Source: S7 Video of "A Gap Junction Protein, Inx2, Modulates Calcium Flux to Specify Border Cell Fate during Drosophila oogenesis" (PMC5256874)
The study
The authors ask what gap junctions do in the somatic follicle cells, the epithelial layer that surrounds the germ line cells of the Drosophila egg chamber, using RNAi, mutants, channel blockers and live imaging of dissected egg chambers.

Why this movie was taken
It is the time-zero control for a drug test. Carbenoxolone (125 µM), a gap junction channel blocker, had just been added to the medium; the same egg chamber was filmed again after 20 minutes in the drug (a separate movie). Genotype c306-Gal4; UAS-GCaMP6: the driver is expressed strongly in anterior follicle cells, and the sensor (green) gets brighter when free calcium rises. Live confocal imaging; left panel, green over the Nomarski (transmitted light) image; right panel, green alone. Methods give 5 s per frame for calcium recordings; printed clock 0 to 215 s. Scale bar 20 µm.

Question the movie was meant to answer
How does free calcium behave in the follicle cells over these few minutes, in which cells, and does the signal change in level or position?

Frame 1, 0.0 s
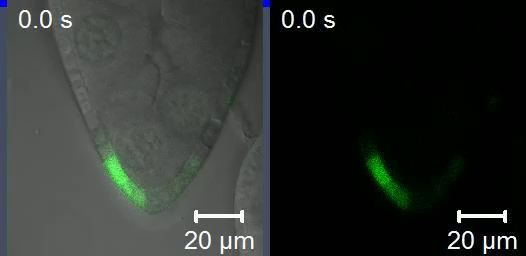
The tip of this egg chamber is a small communicating epithelium, and at time zero its follicle cells differ greatly in calcium signal. Nurse cells, recognisable by their large nuclei, fill the interior right up to the tip, which marks this as the anterior end; a single layer of follicle cells wraps them. In this epithelium, innexins such as Innexin 2 form gap junction channels that can pass ions and small messengers such as IP3 between neighbours. A calcium rise, often released from the endoplasmic reticulum, can therefore spread from cell to cell, while pumps return each cell to rest. Carbenoxolone should close these channels, but it has only just been added, so this recording is meant to show signalling before the block takes hold.

GCaMP6 is bright along one flank of the tip, in a stretch about 25 µm long that is probably a few adjoining cells. It drops abruptly near the apex, probably at a cell border, and the opposite flank is only faintly lit. The likely reading is high calcium in one group beside neighbours near rest. Because c306-Gal4 may drive unequal sensor levels, one frame cannot prove this; a signal that rises, falls or moves within seconds would.

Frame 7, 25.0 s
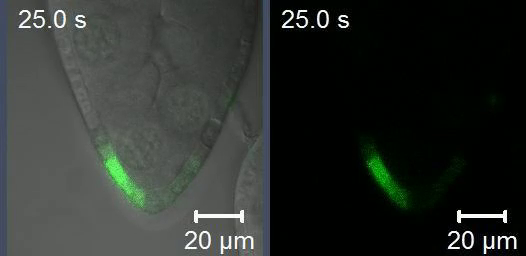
The same follicle cells hold a high calcium signal for the full 25 s, and no wave crosses the tip. The whole bright flank group, including its dimmer apex-side half, keeps its GCaMP6 level within a few percent, while the apex and opposite flank remain faint. GCaMP6 releases calcium within about a second (PMC5138832), so a signal this steady needs either sustained calcium, with release or entry balancing the pumps, or simply more sensor in those cells.

The one change is next door: the dim stretch just behind the bright group, away from the apex, gains roughly a third in signal, mostly between 10 and 20 s, and then levels off. The bright cells do not change meanwhile, so this is not their glow. Calcium or IP3 passing through gap junctions into that neighbour could explain it. A rise taking about 10 s is not too slow for that: in wing discs, waves that need Inx2 advance at only about 0.8 µm/s (PMC4980486), though faster ones of 15 to 18 µm/s also occur (PMC5317010). A response of that cell's own, or a slight focus shift, could also contribute, so spread remains a guess.

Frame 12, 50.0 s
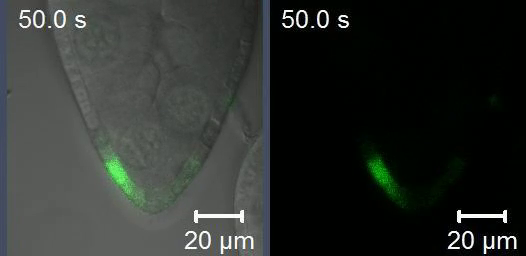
Calcium is now probably falling in the follicle cells nearest the apex, while their neighbours farther back on the same flank stay high. The apex-side half of the bright group loses GCaMP6 signal gradually, most clearly after about 35 s, so by 50 s the strongest signal is confined to the half away from the apex. This favours a real calcium change over unequal sensor expression alone, and bleaching should have dimmed the whole group more evenly. Pumps returning calcium to the endoplasmic reticulum or out of the cell probably now outpace release and entry there. A focus drift, suggested by the changing detail in nearby cells, could still exaggerate the fading.

The dim stretch behind the group loses about half its signal after 35 s, so its earlier rise was temporary and never became a full response. It and the apex-side half fall while the cells between them stay within about a tenth of their plateau, so whatever calcium the high cells pass on no longer keeps their neighbours raised. The apex and opposite flank stay faint, with no wave. Any early carbenoxolone effect on coupling cannot be separated from ordinary recovery here.

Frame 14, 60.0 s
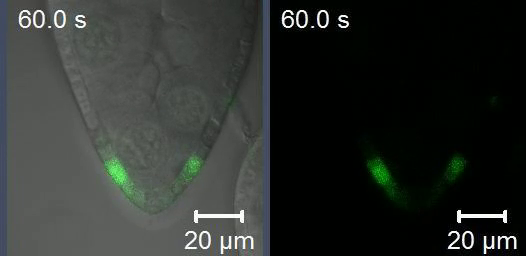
A follicle cell on the opposite flank, faint until now, has started a calcium rise of its own. GCaMP6 goes from near background at 50 s to clearly bright at 55 s, so release or entry suddenly outran the pumps. A local jump this fast cannot come from changing sensor levels, and focus drift is unlikely because the nearby tissue looks much the same. The faintness of this flank earlier was therefore at least partly low calcium.

The rise begins at the end of the lit stretch farthest from the apex, and by 60 s it reaches about 5 µm closer to the apex. That could be calcium filling one cell or passing into a neighbour; the border is not resolved. The apex stays faint, so nothing visible crossed from the first group, whose apex-side half keeps fading. The trigger was probably local, or came from cells out of focus. At least some cells still generate calcium signals this soon after carbenoxolone.

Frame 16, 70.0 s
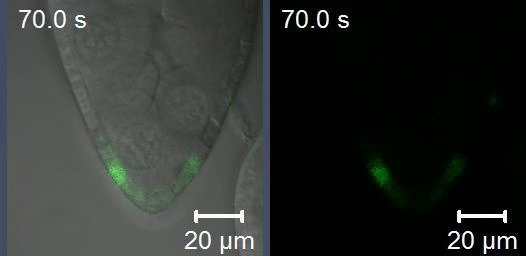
The follicle cell that fired on the opposite flank is already recovering, so its rise was a brief calcium transient. Its GCaMP6 signal peaks at 60 s, is back at its 55 s level by 65 s and is less than twice that of the surrounding cells by 70 s, about 15 s after it became bright. Release or entry has probably stopped, leaving pumps to return calcium to the endoplasmic reticulum or out of the cell. Sensor unbinding takes only about a second, so most of this decline should reflect calcium clearance.

The long plateau in the first group is ending at the same time. Its core, nearly steady until 55 s, drops to about half its plateau signal by 70 s, and the bright region shrinks from both ends to a small patch. The two flanks began at different times, but they now fall together; a shared cause is possible, as is coincidence. The stretch between the fired cell and the apex stays at the level it had at time zero, so no calcium visibly spread toward the apex, apart from a faint shoulder next to the fired cell that fades with it.

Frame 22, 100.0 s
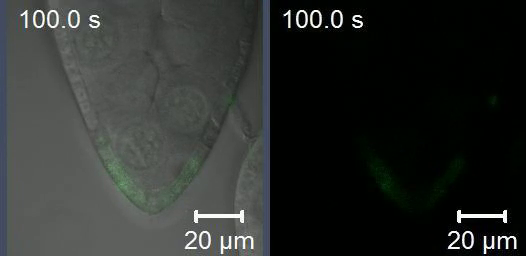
The long calcium plateau in the first group has now ended, leaving the follicle cells on both flanks close to rest. Its last bright core is at less than half its plateau signal at 75 s and has lost most of the remainder by 90 s. The plateau thus held for at least 55 s and was cleared over about the next 30 s, which suggests that release or entry stopped, perhaps as IP3 was degraded or stores ran down, so pumps removed what remained. Bleaching should be more gradual, and nearby nurse cell nuclei stay comparably sharp, making focus loss unlikely.

The two flanks now glow at similar low levels, so the strong contrast at time zero was mainly a calcium difference, not unequal sensor expression. The opposite cell has also finished recovering. As the core fades, the follicle cell area just apex-ward of it brightens again at 95 s by about half over its level at 90 s, across only a few micrometres, and holds through 100 s. This small rise is far weaker than the plateau. It could be calcium or IP3 leaving the core through gap junctions, or a weak release of its own. A carbenoxolone contribution cannot be excluded.

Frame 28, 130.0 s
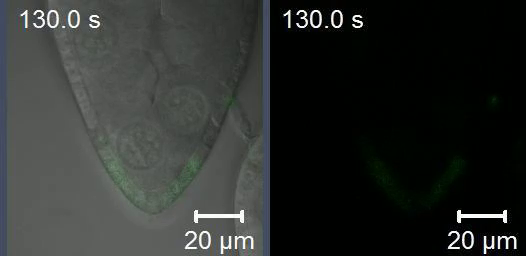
The follicle cell at the far end of the opposite flank has fired a second calcium transient, about 50 to 55 s after its first. GCaMP6 there is near rest at 105 s, bright over roughly 10 µm at 110 s, mostly down by 115 s and close to baseline by 120 s. It reaches the same peak as the first but is shorter: the first stayed above half its peak for three frames, this one for a single frame. Release or entry therefore probably stopped sooner. Repetition at the same site suggests a cell that can recharge, perhaps by refilling its endoplasmic reticulum while IP3 persists, but two spikes do not establish an oscillation.

The signal ends sharply on its apex side and no neighbour brightens afterwards, so the rise stayed local, although a spread completed between 5 s frames could be missed. On the first flank, the small rise beside the old core lasts through 105 s and is gone at 110 s, so it was a weak transient of about 15 s that did not grow into a full response. Whether carbenoxolone already helps confine these signals cannot be told from this recording alone.

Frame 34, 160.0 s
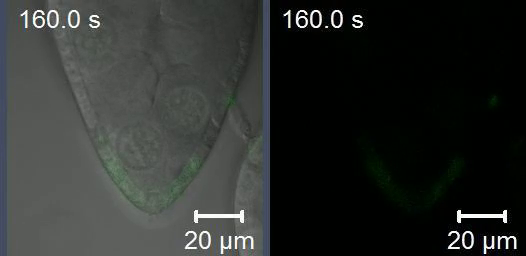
The tip's follicle cells have settled into a shared resting state. Both flanks keep a similar low GCaMP6 signal for these 30 s and the apex a somewhat lower one, with no new transient or wave. Pumps and leak are probably balanced at resting calcium, and the remaining glow is the sensor's baseline. The cell that fired twice stays quiet, but its spikes were about 55 s apart, so a pause this short says little about whether it has stopped or whether carbenoxolone is acting.

The one brief rise is outside this epithelium. At the edge of the neighbouring tissue, near the far end of the thin strand that joins it to this chamber, GCaMP6 appears at 150 s, is strongest at 155 s and is largely gone by 160 s. This is probably a local calcium transient in a follicle or sheath cell there, though slight movement could contribute. The small bright spot where the strand meets this chamber behaves differently: it has crept up since time zero and is now clearly brighter than at the start, without a jump at 150 to 155 s. A cell or fragment slowly loading calcium would do this, as would a slow focus change. No follicle cell follows, so no signal visibly travels between them.

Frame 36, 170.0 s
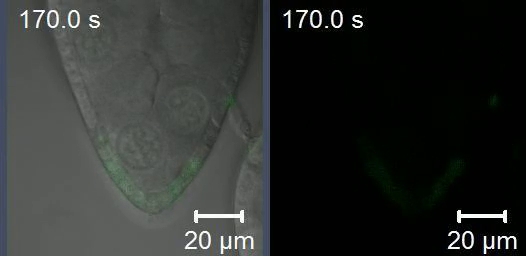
The tip's follicle cells remain at rest, and the cell on the opposite flank that fired twice does not produce a clear third transient. Its spikes at 55 and 110 s would put the next near 165 s if it were a regular oscillator. At 165 and 170 s, though, its GCaMP6 signal stays close to the level of its neighbours, and the hint of extra brightness at its far end is no larger than ordinary frame-to-frame variation. The cell therefore either fires irregularly, has a longer refilling or IP3 cycle this time, or has stopped. A missed beat is weak evidence for carbenoxolone acting, because two spikes never established a rhythm.

The first group shows no renewed plateau, and no wave crosses the apex. The neighbouring tissue beyond the strand stays dim after its brief rise, which supports a transient that ended locally, with no follicle cell here responding.

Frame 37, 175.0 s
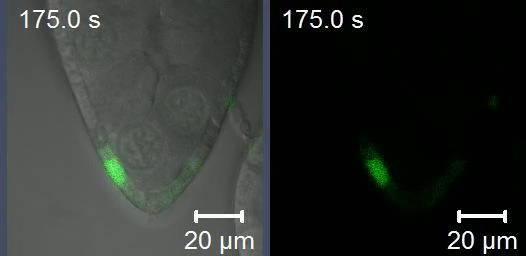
The flank that held the long plateau has fired again: within one 5 s interval, a follicle cell in the first group's territory goes from near rest to strongly raised calcium. GCaMP6 is bright over about 11 µm, probably one cell, with no build-up at 170 s. So sudden a jump suggests regenerative release from the endoplasmic reticulum, perhaps triggered by IP3, or a burst of entry. This cell was not exhausted by its earlier plateau; about 85 s at rest was enough to respond again.

The responding stretch is the brighter half of the first group, the part that outlasted the rest during the first plateau. It ends sharply at the place where the first plateau stepped down, probably a cell border. The apex-side half, which was also high at time zero, has not fired with it and shows only a faint shoulder, and the apex and opposite flank stay low. The stretch just behind, away from the apex, brightens more weakly. Calcium or IP3 crossing gap junctions could explain that, as could a weaker response of its own or glow from the bright cell; both appear in the same frame, so no direction can be read yet. Carbenoxolone has clearly not abolished calcium signalling by now.

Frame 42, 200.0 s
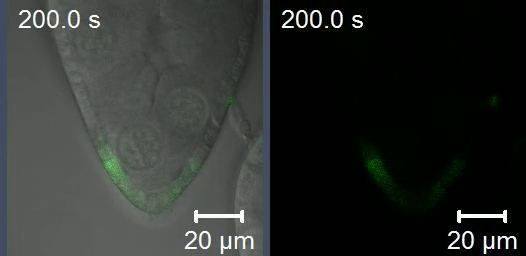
The responding follicle cell holds calcium high for about 15 s and passes a weak, delayed rise to both neighbours, then returns most of the way to rest. GCaMP6 in this cell is almost flat from 175 to 185 s. Meanwhile its apex-side neighbour, barely raised at 175 s, reaches about twice its resting level by 185 s, and the tissue several micrometres behind also keeps rising for another 5 to 10 s. Glow from a steady source would not grow like this. The later, weaker rise with distance on both sides fits calcium or IP3 leaking outward through gap junctions, though slower responses of the neighbours' own cannot be excluded. Neither neighbour fires fully, so the spread is graded and dies out within about a cell; it does not become a regenerative wave. In wing discs with reduced IP3 receptor, bursts likewise travel only one or two cell diameters, at about 0.5 µm/s (PMC4980486).

The signal dips at 190 s and falls steeply to about a third of its excess by 200 s, and the neighbours fade too. This response is far shorter than the same flank's first plateau, perhaps because IP3 fell sooner. Within the cell, the end away from the apex clears last. The apex and opposite flank stay low, so the spread did not reach them visibly. A brief, confined response could reflect early carbenoxolone action or ordinary variability.

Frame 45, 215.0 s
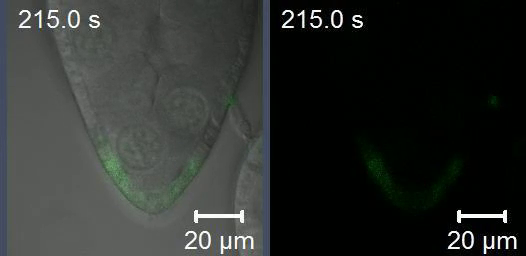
The first group's follicle cell continues to recover, and the tip ends the recording close to rest. Its remaining bright core keeps fading, and by 215 s GCaMP6 there is about twice its level before this response and less than twice that of the opposite flank. The decline is slower than the steep fall before 200 s, as expected when pumps clear the last of the excess calcium and the level nears baseline. The weakly raised stretch behind fades to a small residue.

The rest of the tip does not fall with it. The apex, and more slightly the opposite flank, drift up by about a quarter to two fifths over their quiet level, with no front and no single cell standing out. A low diffuse rise in calcium would look like this, but so would a small focus change, and the apex only regains roughly its level at time zero. The cell that fired twice has been quiet for about 95 s since its last spike ended, so a regular 55 s rhythm looks unlikely.

Over the whole recording, calcium rose and fell repeatedly at a few fixed sites, at different times on each flank, with weak spread to immediate neighbours but no visible wave across the apex. These cells could still signal soon after carbenoxolone was added. Whether the drug already limited spread between them needs the 20-minute movie and an untreated comparison.

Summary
The anterior follicle cells form a thin epithelium over the nurse cells. Calcium rises in them when release from stores or entry outpaces the pumps, and GCaMP6 reports the balance. Gap junctions could pass calcium or IP3 between neighbours; here full responses stayed local and only weak rises appeared next door. At 0 s one flank already held high calcium over about 25 µm. The stretch behind it rose slightly from 10 to 20 s. The apex-side half faded first, clearly from about 35 s, and the core was cleared between about 60 and 90 s, followed by a weak 15 s rise just beside it. On the opposite flank, a probable single cell fired at 55 to 60 s, recovered by about 75 to 85 s, and spiked again at 110 s for about 10 s. The tip then rested until part of the first flank fired again at 175 s, over about 11 µm. That response stayed high for about 15 s while both neighbours rose weakly and later, peaking around 185 s; it fell steeply by 200 s and left a modest residue at 215 s. The mechanism was not tested in this movie. Store release is likely: in the companion movies of another chamber, a similar flank signal seen before a PLC inhibitor is absent after it.

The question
Free calcium in these cells is dynamic: it changes in level, and in position mainly by switching on and off at a few sites. Two anterior flank groups respond at different times, while the apex stays low. No wave crosses the tip, but at 175 to 185 s a weak rise extends to neighbours on both sides of the active cell with a delay of 5 to 10 s, as leakage through gap junctions would. Frames at 0, 60, 95, 110, 130 and 175 to 215 s show this. The movie answers the descriptive question clearly for this one egg chamber and plane. It answers only partly how signals pass between cells: borders are unresolved, 5 s sampling could miss fast spread, and focus drifts slowly. It cannot by itself show what carbenoxolone does. In the companion movie of the same chamber after 20 min in the drug, the tip keeps a low steady signal and no cell fires for 215 s. That fits a block, but one pair of short movies without a time-matched untreated chamber could also reflect run-down. In endothelium carbenoxolone also inhibits IP3-evoked release itself (PMC9328419), so lost signals need not mean closed gap junctions.

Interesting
1. One flank gave a plateau of at least 55 s, then one of about 15 s. Release may shorten as stores or IP3 run down, or as the drug begins to act. The difference is clear, its cause unknown. In the untreated c306-Gal4 companion movie, responses in one chamber also range from about 20 s to over a minute, so variability alone could explain it. Longer recordings with and without carbenoxolone, plus IP3 receptor RNAi, would test this.

2. The apex-side neighbour behaved differently each time: high together with the core at 0 s, weakly raised after the core fell at 95 s, and weakly raised with a delay at 175 to 185 s. Coupling may deliver calcium or IP3 that only sometimes reaches the threshold for release, or the drug may already be weakening it. I am fairly sure of the delay, because the active cell was steady meanwhile. Membrane-marked, faster z-stack imaging with inx2 RNAi in the neighbour alone would test it.

3. The apex carried baseline sensor signal but never fired clearly. This is not a fixed rule, since a cell near the apex fires in the untreated companion chamber, followed by a neighbour 15 to 20 s later. Cells here, possibly including polar cells, may respond rarely or out of plane. Confidence is low with one chamber. A co-expressed calcium-insensitive reporter, a polar cell marker and local IP3 uncaging would separate sensor level from responsiveness.

